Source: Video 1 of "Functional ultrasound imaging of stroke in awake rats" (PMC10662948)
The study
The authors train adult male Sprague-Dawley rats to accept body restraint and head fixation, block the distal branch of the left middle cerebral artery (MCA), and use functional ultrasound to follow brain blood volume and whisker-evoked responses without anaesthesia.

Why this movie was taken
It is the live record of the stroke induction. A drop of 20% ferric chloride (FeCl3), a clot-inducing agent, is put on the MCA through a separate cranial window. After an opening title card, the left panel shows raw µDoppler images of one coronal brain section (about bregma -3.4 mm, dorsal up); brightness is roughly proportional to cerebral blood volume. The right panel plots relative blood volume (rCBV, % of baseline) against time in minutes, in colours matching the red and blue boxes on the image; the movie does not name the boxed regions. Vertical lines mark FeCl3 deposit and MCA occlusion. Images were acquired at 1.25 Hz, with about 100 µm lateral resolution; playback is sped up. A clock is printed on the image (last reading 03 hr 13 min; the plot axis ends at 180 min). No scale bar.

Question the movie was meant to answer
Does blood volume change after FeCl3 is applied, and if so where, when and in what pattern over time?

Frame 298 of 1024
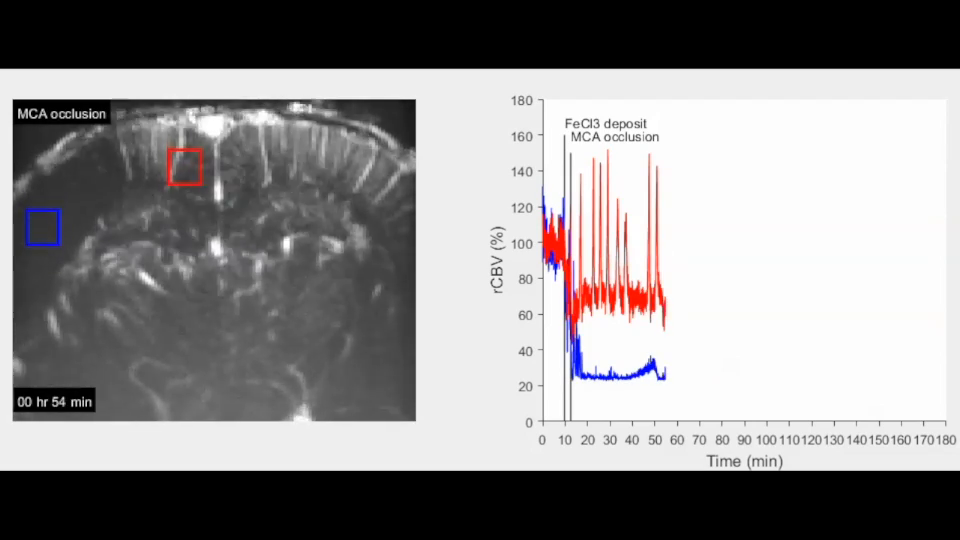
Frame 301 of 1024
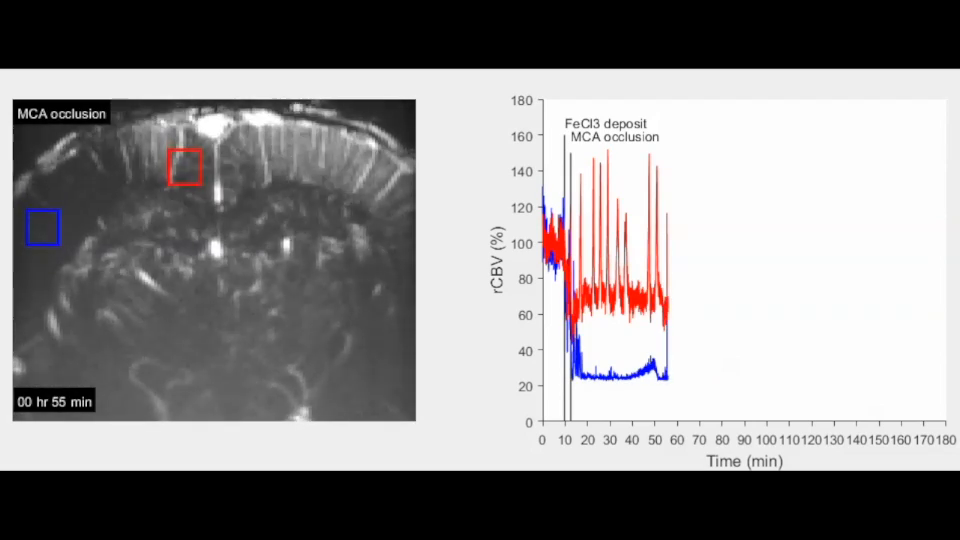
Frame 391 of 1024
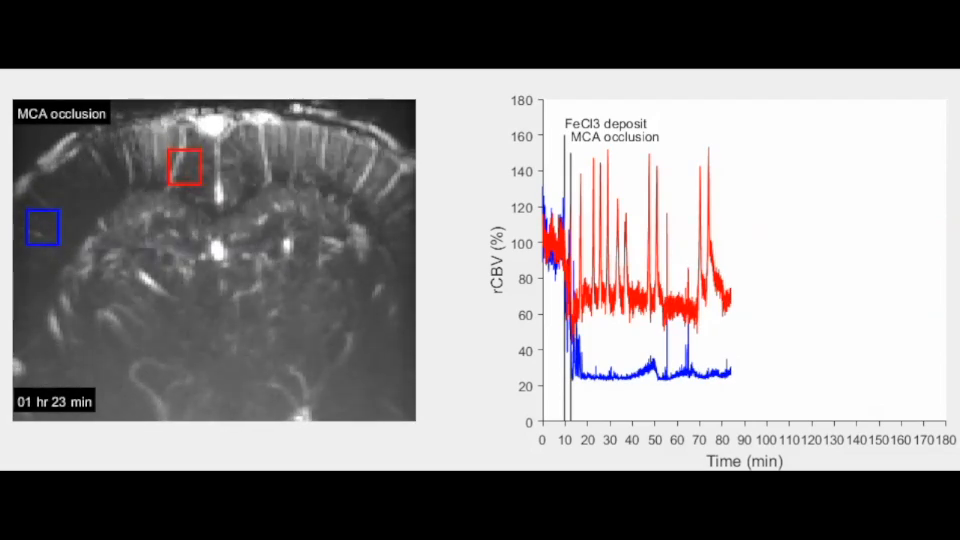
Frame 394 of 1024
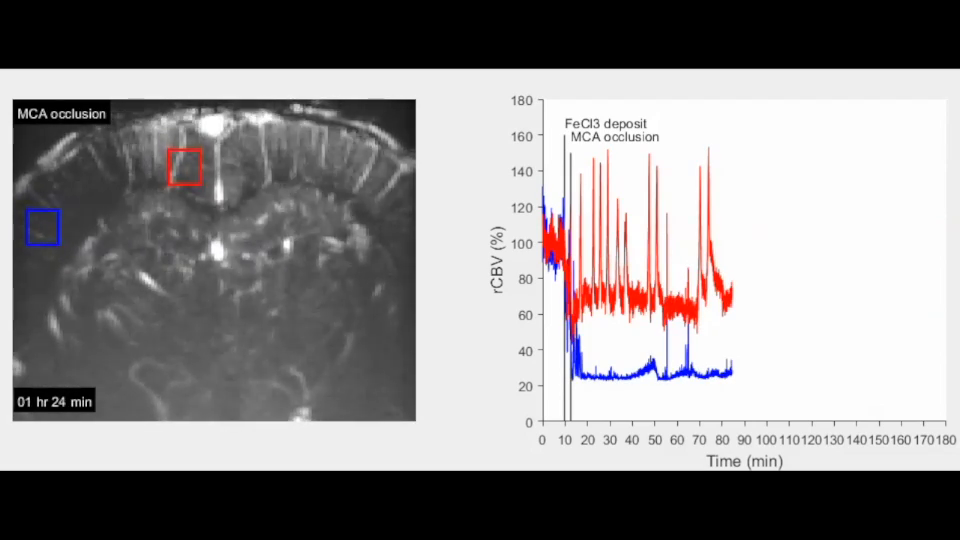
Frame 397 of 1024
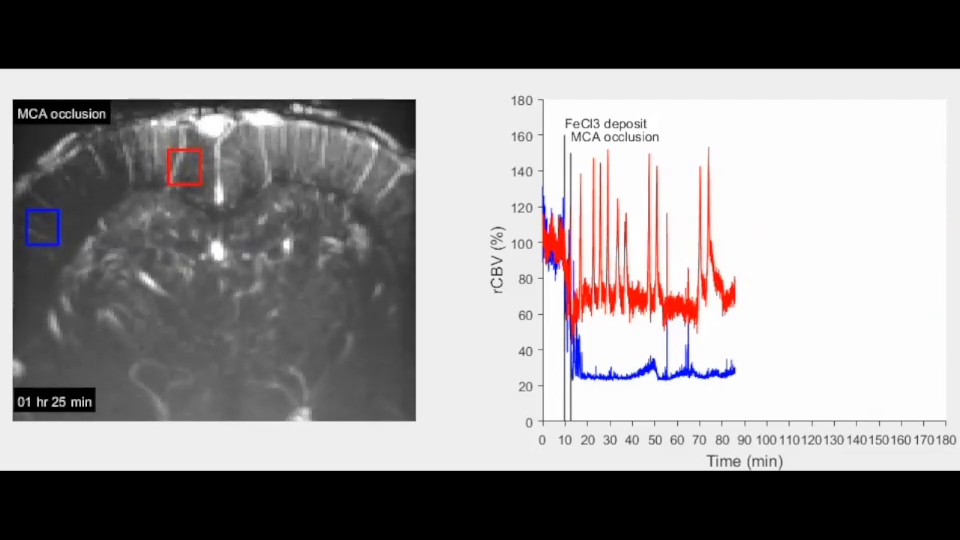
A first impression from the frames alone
Repeated hippocampal filling bouts, usually left first and right following, far from the clot. Seen: diffuse blood signal fills the hippocampi at about 53, 63-65, 73, 81-94, 127, 137-141 and 154-162 min, while large deep vessels hold position. The left usually leads by up to about a minute; at 154 min the right was slightly ahead. Whole-image flashes mark movement in several bouts (65, 82, 155, 161 min). No such filling was noted before 52 min. The background describes only the cortical stroke. Inference: left-first recruitment with movement fits seizure-like discharges crossing the hippocampal commissure after distal MCA occlusion. Hippocampal depolarization, REM-like sleep or arousal remain open. Some bouts follow a cortical wave (53, 127 min), some precede one (137, 141 min) and some have none nearby, so cortical waves are not a simple trigger.

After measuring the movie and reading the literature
Hippocampus repeatedly floods with blood after cortical stroke
In one awake rat with a stroke in the cortex, the hippocampus, which lies outside the blocked territory, filled with blood again and again, on the left alone or on both sides, in a pattern that looks like hippocampal seizures, although no electrical recording exists to prove it.

There is no hippocampal EEG, video or sham rat behind this movie, so electrical seizure, its route and its trigger cannot be tested here. What follows is one rat.

The filling itself is real. From about an hour into the recording the hippocampus, outside the blocked territory, fills with blood in 6 clusters (7 onsets). Its grey level, which varies by about 1 when quiet, climbs by about 30, roughly a doubling of blood volume on this compressed scale. Ratio maps draw the hippocampus on the left alone or on both sides, and right thalamus changes by 1.3% or less in 12 of 12 sampled events.

"Left first" holds in 5 of 7 onsets (4 of 6 clusters); right leads by one frame in 2. The firmer asymmetry is time filled alone: left 13 min, right 0.6.

Three added measurements bear on cause. Right cortex dims in 6 of 8 two-sided events and 0 of 4 left-only ones; 8 of its 10 deepest dips fall in the 9.9% of frames with two-sided filling, and 0 of 20,000 shifts matched, though single-event effects are small. Movement flashes fall in bouts in 6 of 8 frames (p=0.006), but 4 earlier flashes had no bout. Cortical depolarizations are no nearer to onsets than chance (p=0.54), though 3 of 7 onsets lie within about a minute of one. Both tests of cortex and movement were chosen after seeing the data.

Hippocampal seizures fit best, at about 70%. Depolarization alone would have to repeat every 1-3 min and cross the midline; REM surges are brain-wide. FeCl3 could be the irritant.

Both hippocampi also drop at about 55 min and stay low. This could be postictal, as in PMC5154758, but it follows the weakest event, and Rat #2's hippocampus is also low without visible bouts. I leave that link open.

The passages of the paper that I read do not report the bouts. The filmed rat matches Rat #4; the only regional map shows Rat #2, with no bouts by eye. So bouts are seen in 1 of 2 viewable rats, unknown in 3. Fig 1, Fig 4 and Fig 3 supplements 1-3 were not opened.

The nearest paper opened, PMC6123792, already shows hippocampal EEG seizures soon after MCA occlusion in mice. What is left as new is their likely vascular picture, in one awake rat with a distal cortical stroke: a new case of a known kind. The authors' raw data from all five rats could settle how common it is.

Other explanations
1. Hippocampal spreading depolarization (SD) alone: about 12%. For: minute-long hyperaemia then low flow; 3 of 7 onsets (73, 127.8, 137.8 min) lie within about 1.1 min of a cortical SD. Against: refills in 1-3 min; whole section fills within 1-2 frames; SD does not cross the commissures (established knowledge); overall, onsets are no nearer to cortical SDs than chance (6.05 against 5.96 min, p=0.54), a weak test with 7 onsets. It cannot be excluded without DC recording; seizure with SD on top is counted as seizure.
2. REM-like sleep or arousal: about 8%. For: sleep unmonitored. Against: REM hyperaemia in rats is brain-wide (PMC9705305, abstract); here thalamus is flat and many bouts are left only.
3. Purely vascular cause (redistribution or reopening in the posterior cerebral territory): about 7%. For: level shift on both sides at 55 min. Against: one-sided and two-sided minute-long events with thalamus spared.
4. Movement or Doppler artefact: about 2%. Against: hippocampal outline; most bout frames have no flash.
5. Whisker stimulation, given throughout: about 1%. Against: no strong bouts in the first 50 min; no hippocampal response in the published averages viewed.
6. FeCl3 as convulsant: a rival for the trigger, not for seizure. Iron salts injected into cortex are epileptogenic (established knowledge); no sham or vehicle recording separates it from ischaemia.

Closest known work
Nearest, opened: PMC6123792. Mice, intraluminal MCA occlusion, EEG: non-convulsive hippocampal seizures of 10-70 s within 90 min, stronger in hippocampus than cortex, sometimes hippocampus alone; none in 10 shams. Same: timing, scale, hippocampal dominance. Differs: species, occlusion that injured ipsilateral hippocampus, electrical not vascular. Left as new: a blood-volume picture of both hippocampi at once, in one awake rat with a distal cortical stroke, showing one-sided and two-sided bouts.
PMC5154758, opened: seizures in rodents are followed by hippocampal hypoperfusion/hypoxia (mean 73 min). Differs: evoked or epileptic seizures, no stroke.
PMC7812510, opened: rat photothrombosis under anaesthesia, no spontaneous seizures in 4 h; it cites acute seizure rates of 28-81% in rat MCA occlusion and hippocampal seizures in 66% of photothrombosis rats in the first week (Lippmann 2017, PMC5435286, not opened).
Not opened, abstract only: PMC3827478 (non-convulsive seizures after permanent MCA occlusion in rats), PMC9705305 (REM functional ultrasound), PMC11817788 (hippocampal seizures depress cortex in awake mice).
In 10 or fewer searches of open papers I found no report of hippocampal vascular bouts imaged after distal cortical stroke; closed papers were not searched.

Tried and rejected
Cortical SD as a general trigger: not supported (p=0.54, 7 onsets; 3 onsets do lie within about 1.1 min of an SD). Motion artefact: rejected by flash-free frames and maps. Travelling wave inside the hippocampus: not resolved at 13 s. The 53-54 min event as a full bout: weak. Reading grey ratios directly as rCBV: dropped, display is compressed (the axis calibration in a check was wrong and redone). Video 2: too short and averaged. Postictal cause of the lower level: kept only as inference, because of its timing after the weakest event and the blue hippocampus of Rat #2. The cortical-dimming and movement tests were chosen after seeing the data.

